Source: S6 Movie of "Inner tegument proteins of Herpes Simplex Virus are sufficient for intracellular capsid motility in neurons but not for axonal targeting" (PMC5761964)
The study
The authors infect cultured cells and primary sensory neurons with HSV-1 mutants whose capsids carry different inner tegument proteins, and ask how this affects capsid movement inside the cell and targeting to axons.

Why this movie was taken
It is one of four neuron movies, comparing the parental virus with mutants lacking pUL36, pUL37 or pUL20. This one shows the cell body of a dorsal root ganglion neuron cultured from adult mice and infected with the mutant that lacks the whole UL36 gene (HSV1(17+)Lox-CheVP26-ΔUL36). The small capsid protein VP26 is tagged with mCherry, so the signal reports capsids. Spinning disk microscopy, 22 to 31 h after infection, 20 images per second; printed clock 0.00 to 44.80 s (about half the file's frames are repeats). Left panel: mCherry with inverted contrast, so dark means bright signal. Right panel: coloured lines are automatically computed particle tracks. The paper does not say what the large dark bodies are. Scale bar 5 µm.

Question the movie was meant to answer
How, if at all, do the labelled particles move in the cell body with this mutant?

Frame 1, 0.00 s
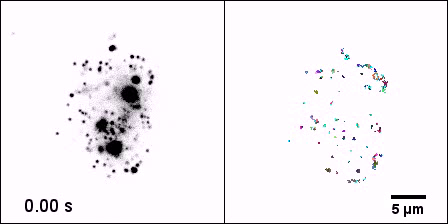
This neuron is making HSV-1 capsids, 125-nm shells carrying VP26-mCherry, in a late stage of infection. From other work, capsids assemble and package DNA in the nucleus, then cross the nuclear envelope into the cytosol. There pUL36, a very large inner tegument protein, anchors to the capsid vertices and recruits pUL37. Capsids that expose this layer bind dynein and kinesins in cell-free assays, whereas untegumented capsids do not (PMC2900298), and these motors carry them along microtubules to the membranes where they are enveloped, and in neurons toward the axon. Without pUL36, capsids can still assemble and reach the cytosol, but pUL37 should not attach, so the film tests whether any directed transport remains.

The labelled part of the cell body, roughly 13 by 18 µm, already holds dozens of separate puncta, many near its periphery, so VP26 is plentiful and many particles are probably cytosolic. Each punctum could be one capsid or a small cluster, since both blur to similar spots. Bodies 2 to 3 µm across are far too large to be single capsids; they could be nuclear assembly sites or aggregates of capsids or VP26, and no nuclear marker decides this. One still cannot show motion, but the tracks, presumably computed from the whole recording, are tangled and mostly under 1 µm, with overlapping patches up to about 2.4 µm along one edge, hinting at jiggling rather than long runs.

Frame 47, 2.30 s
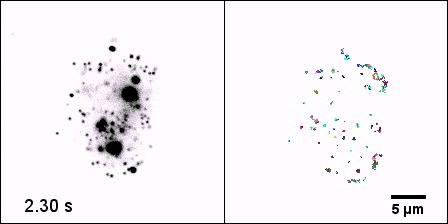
Over these 2.3 s the capsids jostle locally, and no punctum can be followed on a sustained run. In other work, motors carry HSV-1 capsids at roughly 1 µm/s or more, so one engaged capsid could have crossed several micrometres by now. Instead, puncta along two stretches of the cell's edge, near the smaller round body and at the opposite end, shuffle by about 1 µm or less and reverse or regroup within fractions of a second. That fits thermal motion, probably helped by general stirring of the cytoplasm, though crowded neighbours cannot always be told apart.

Mobility is uneven. Several puncta on the opposite flank, and the large bodies, barely move, so the whole cell is not drifting; these puncta may be tethered, caged by cytoskeleton or membranes, or larger clusters. Puncta that fade probably leave the focal plane. The track overlay is unchanged, supporting that it summarises the whole recording. Loss of motor recruitment would explain this, but 2.3 s cannot exclude rare runs.

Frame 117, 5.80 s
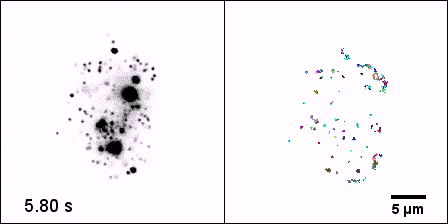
Over another 3.5 s the capsids still make no sustained directed run, and they appear to stay local. Isolated puncta on the quiet flank remain in place, so they are probably tethered or caged, since free cytosolic diffusion should have displaced them visibly. Along the mobile edge beside the two round bodies, a pair of puncta turns from side by side to one behind the other, spreads to about 1 µm, then closes to about 0.5 µm. Such reversal fits random jostling better than steady motor pulling, although crowded neighbours may swap identity.

The compact body at the near tip, nearly 1 µm across, also creeps and wobbles by about 0.4 µm, while one or two small puncta wander just outside it. The smaller round body, only slightly larger, does not move measurably, and many smaller puncta stay fixed too. Local surroundings, more than particle size, may therefore set mobility; the edge could be looser, more fluid cytoplasm, or itself moving. Puncta fading at the far tip probably left focus. Rare runs remain possible.

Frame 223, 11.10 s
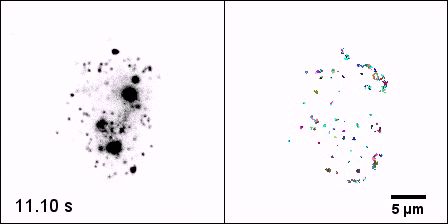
The capsids keep exploring, and after 11 s no fast run can be followed. At the near tip, a small punctum about 1.3 µm outside the compact body comes to abut it within a second. Others then appear beside the body and vanish, while its outline turns from round to elongated. At the far tip, a punctum touching another body at 7.6 s leaves it along the cell's edge and, if it is one particle, lies about 2.4 µm from the body's centre by 11.1 s. At roughly 0.4 µm/s, with pauses, this is slower than motor runs known from other work, and random motion can produce one such displacement among many puncta. A second punctum about 1 µm from the same body stays put. Such brief contacts fit particles wandering around these bodies better than stable capture, and unresolved neighbours or tumbling could explain the changing outline. Nearby, a pair of puncta swings from side by side to one behind the other while staying in the same area.

Isolated puncta on the quiet flank hold position throughout, which strengthens the case for tethering or caging. Some of these stationary puncta also dim, so bleaching probably adds to loss of focus. The mixture of wandering and fixed particles fits failed motor recruitment without pUL36, although short runs among crowded puncta could be missed.

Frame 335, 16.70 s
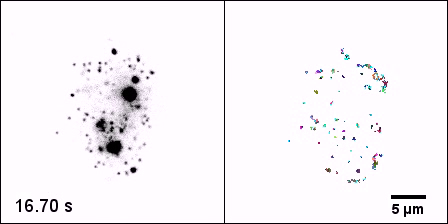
The capsids still wander locally without a sustained run, and some of that wandering is along the depth axis. A punctum in the otherwise sparse interior, several micrometres from the largest round body, appears within about 0.2 s near 11.7 s, dims by 13.6 s, brightens again at 14.4 to 14.8 s at nearly the same spot, then weakens. Bleaching cannot explain the recovery, so this particle probably bobs through the focal plane, as thermal motion would make it do.

Along the mobile edge, a dense group breaks up within a second and its puncta keep regrouping. On the same side near the far tip, two puncta close from about 1.5 to 0.5 µm by 13.1 s. One then stays almost still while its partner dims and brightens beside it, and a third, distinct from 14.3 s, lies about 2 µm from the still one at 16.7 s. Mobile and nearly fixed capsids thus lie within a micrometre of each other.

Four puncta on the opposite side near the near tip keep their spacing throughout, so confinement remains uneven. The near-tip body turns from elongated one way to the other, favouring tumbling or unresolved neighbours over growth. This still fits absent motor recruitment, but brief runs out of focus cannot be excluded.

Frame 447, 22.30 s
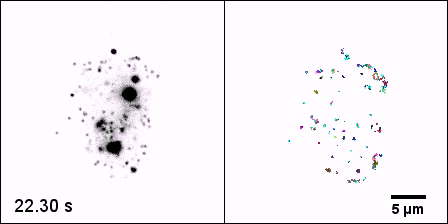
The capsids still go nowhere in a sustained way: over 5.6 s, time enough for a motor-driven capsid to cross about 5 µm at the rates known from other work, mobile puncta mostly reshuffle within the same stretches of the cell's edge. Near the smaller round body, puncta scatter, then gather into a tight group nearer the near tip. Beyond them, the outermost signal blurs and sharpens repeatedly between 20.1 and 22.3 s, as at 20.5 s when it is a faint smear and at 20.9 s when it is one distinct punctum. A neighbour little more than 1 µm inward stays visible until about 21.7 s. The fading is therefore not shared along the edge, and single capsids wandering in and out of focus explain it more simply than movement of the edge cytoplasm as a whole.

Toward the far tip, a loose trio on the same side keeps rearranging without leaving. The isolated puncta on the opposite flank stay put, still favouring tethering or caging. The near-tip body returns from elongated to compact, again arguing against growth. All this fits failed motor recruitment without pUL36, but cannot by itself prove it.

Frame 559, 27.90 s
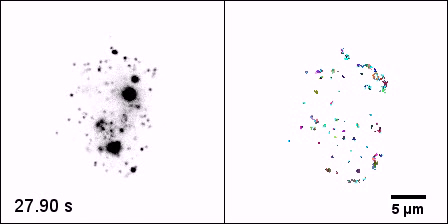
The capsids go another 5.6 s with no run that can be followed, and their apparent pairings keep changing. On the mobile side toward the far tip, two or three puncta repeatedly merge and separate: one compact spot at 25.3 s, two at 26.2 s, one again at 26.8 s, three in a row by 27.4 to 27.7 s, and a compact spot at 27.9 to 28.0 s. Overlap that undoes itself within a second is unlike capsids sticking firmly together, but their repeated return suggests they share a small compartment or a loose link. Across the cell near that tip, a pair again turns from side by side to one behind the other, about 0.6 µm apart, then nearly merges, behaving similarly.

Near the smaller round body, the tight group scatters by 27.9 s, while three puncta farther along that edge crowd together near 26 to 27 s and loosen again. Gathering there is therefore transient, not build-up at a transport site. A small punctum now touches the near-tip body, giving it an elongated outline, which favours a neighbour over tumbling here. The isolated puncta on the quiet flank stay caged or tethered.

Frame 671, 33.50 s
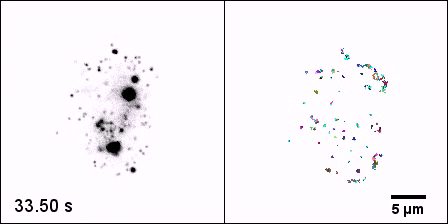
The capsids still make no run that can be followed, even though another 5.6 s has passed, and their contacts with larger bodies remain reversible. At the far tip, small puncta keep changing places beside the body: one is distinct at 29.0 s, two faint ones lie there at 29.8 s, one touches the body at 30.6 s, and one is still about 0.8 µm from its centre at 33.5 s. Another neighbour, about 1 µm away on the inward side, stays there throughout although it weakens. At the near tip, the small neighbour separates, is lost near 29.8 s, is back by 31.0 s and lies about 1 µm away at 33.5 s, leaving the body compact. Lasting capture is not seen, as expected if thermal motion repeatedly brings loosely held particles together.

On the mobile side toward the far tip, the compact spot of 29.8 to 31.3 s opens into three weaker puncta in a row by 31.9 s, closes again by 32.2 s and is two by 33.4 s. This again favours reversible overlap over aggregation. Isolated puncta on the quiet flank and the clump between the large bodies keep their layout, so tethering or caging persists. Nearer the near tip on that flank, however, a pair now looks like one spot and an outer neighbour fades, so even that group is not wholly fixed.

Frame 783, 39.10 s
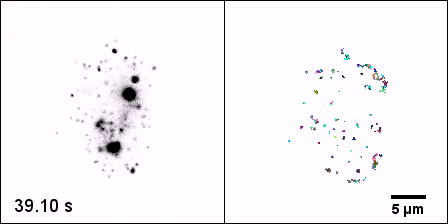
The capsids still show only local wandering, and after 39 s no sustained run can be followed. At the far tip, two faint puncta about 1 µm from the body, one on its inward side, remain through most of the interval. On the side toward the mobile flank, the pair present at 33.5 s about 3 µm from that body separates. One stays near the mobile flank, while the other fades after 36.2 s about 2 µm from the body. By 37.1 s a punctum lies 1.4 µm from the body on that side, touches it near 38.9 s and is about 1 µm away again by 39.2 s. If it is the same capsid, it drifted in over several seconds, slowly for motor transport, and touched without capture; arrival from another depth is equally possible. At the near tip, the small neighbour is last clear at 34.6 s, one returns by 37.0 s and comes close at 37.9 s, and two faint puncta lie beyond the body at the end, again without capture.

The outermost puncta beside the smaller round body crowd and loosen, leaving one apparent spot. Two isolated puncta on the quiet flank and the clump between the large bodies hold position, so caging or tethering persists. Gradual dimming of several fixed puncta fits bleaching.

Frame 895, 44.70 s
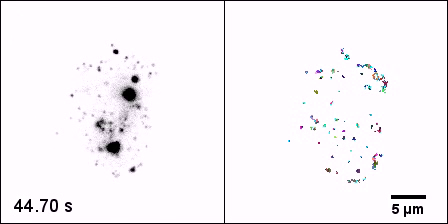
The capsids end the recording as they began, wandering locally with no sustained run that can be followed, although 44.7 s would let a motor-driven capsid cross this cell body more than once. On the mobile edge beside the smaller round body, the single spot of 39.1 s resolves into three within 0.2 s, so it was chance overlap, and four or five puncta crowd there by 40.7 s before spreading again. At the far tip, small neighbours touch the body on different sides at 41.1, 42.7 and 44.1 s and part from it in between, while faint puncta gather along the adjacent edge. Such regrouping fits thermal motion with overlap and refocusing.

The two most isolated quiet-flank puncta and the clump between the large bodies still hold position, so tethering or caging probably adds to the lack of transport. This fits failed motor recruitment, but without pUL36 the capsids should also lack pUL37, so this movie cannot separate their roles. Poor cell health could also limit motion; the parental and ΔpUL37 neurons are the needed comparisons.

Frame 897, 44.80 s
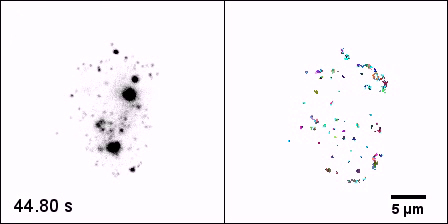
The capsids do not visibly change their behaviour in this last 0.1 s, and the interval is too short to test transport: even a capsid moving at 1 µm/s would advance only about 0.1 µm, less than one blurred spot. The isolated puncta on the quiet flank, the clump between the large bodies and the body at the far tip hold position. Fainter puncta around them shift or change strength slightly, which small diffusive steps, focus or noise could all produce.

The conclusion therefore rests on the whole recording, in which ΔUL36 capsids wander, regroup and stay local, and the unchanged tracks remain short and tangled. This is what capsids unable to engage motors productively would probably do, with caging or tethering holding some still. The movie shows the lack of sustained transport in this one cell body, but not its molecular cause.

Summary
HSV-1 capsids assemble in the nucleus and, once in the cytosol, normally carry pUL36, which binds pUL37 and helps them engage microtubule motors. This neuron makes capsids without pUL36. At 0.00 s dozens of VP26-mCherry puncta, single capsids or small clusters, already surround several bodies too large to be single capsids. Over 44.8 s no punctum can be followed on a sustained run.

Puncta along the edge beside the smaller round body and near the far tip separate and regroup within about a second. They spread roughly as diffusion predicts, at about 0.03 to 0.04 µm²/s, and some cover 1 to 2 µm in several seconds. This is close to the 0.04 to 0.09 µm²/s reported for HSV-1 capsids diffusing in nuclei (PMC8673650). Other puncta, on the quiet flank and between the large bodies, shift by only about 0.1 to 0.25 µm over 5 s, so they are probably tethered or caged. One interior punctum appears near 11.7 s, dims and brightens again by 14.4 to 14.8 s, probably bobbing through focus. Contacts with the tip bodies reverse, as at the far tip between 37.1 and 39.2 s. Isolated fixed puncta lose about half to four fifths of their signal by the end, which fits bleaching.

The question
The labelled particles move, but only by random-looking wandering: some diffuse along the edge, others hardly move, and none shows a sustained directed run. The largest displacement tracked in 2 s is 1.7 µm along a winding path, as expected by chance for diffusion. In the companion parental neuron the same tracking finds capsids that run 2 to 4.5 µm almost straight in 2 s. It also finds runs in the ΔUL20 neuron, but no comparable ones in the ΔUL37 neuron. The movie therefore answers the question clearly for this cell body, except for brief runs among crowded puncta or out of focus. The best evidence is the spread of the edge puncta, the fixed puncta at 11.10, 22.30, 39.10 and 44.80 s, and the short, tangled tracks. Failed motor recruitment is the likely reason. The matching loss in ΔUL37 suggests that missing pUL37 could contribute, but one cell per virus cannot exclude poor cell health or address axonal targeting.

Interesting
1. Capsid mobility differs by region: edge puncta diffuse while quiet-flank and central puncta stay put. The fixed ones may be held by cytoskeleton, membranes or, if some are nuclear, chromatin, although HSV-1 capsids can diffuse within nuclei (PMC8673650). I am sure of the difference, not the cause. A nuclear marker, inert particles of capsid size, and microtubule or actin disruption would test it.

2. On the mobile side toward the far tip, the same stretch shows puncta that merge into one spot and separate again many times between 25.0 and 33.5 s. They may share a small compartment or be loosely linked rather than meeting by chance. Confidence is low, because overlap in depth looks the same. Fast volume imaging with a membrane marker would test this.

3. The large bodies differ in form: the two beside the mobile edge near the near tip are round, the one nearer the far tip is angular, and the clump between the large bodies is irregular and breaks up into separate puncta from about 22 s as it dims. The round ones could be dense VP26 assemblies and the clump a loose capsid cluster. In other work, some tagged VP26 forms nuclear aggregates that often lack capsids (PMC3432071). I am moderately sure of the outlines; the interiors are saturated on this display, so their nature is open. A nuclear marker, correlative electron microscopy and photobleaching recovery would help.

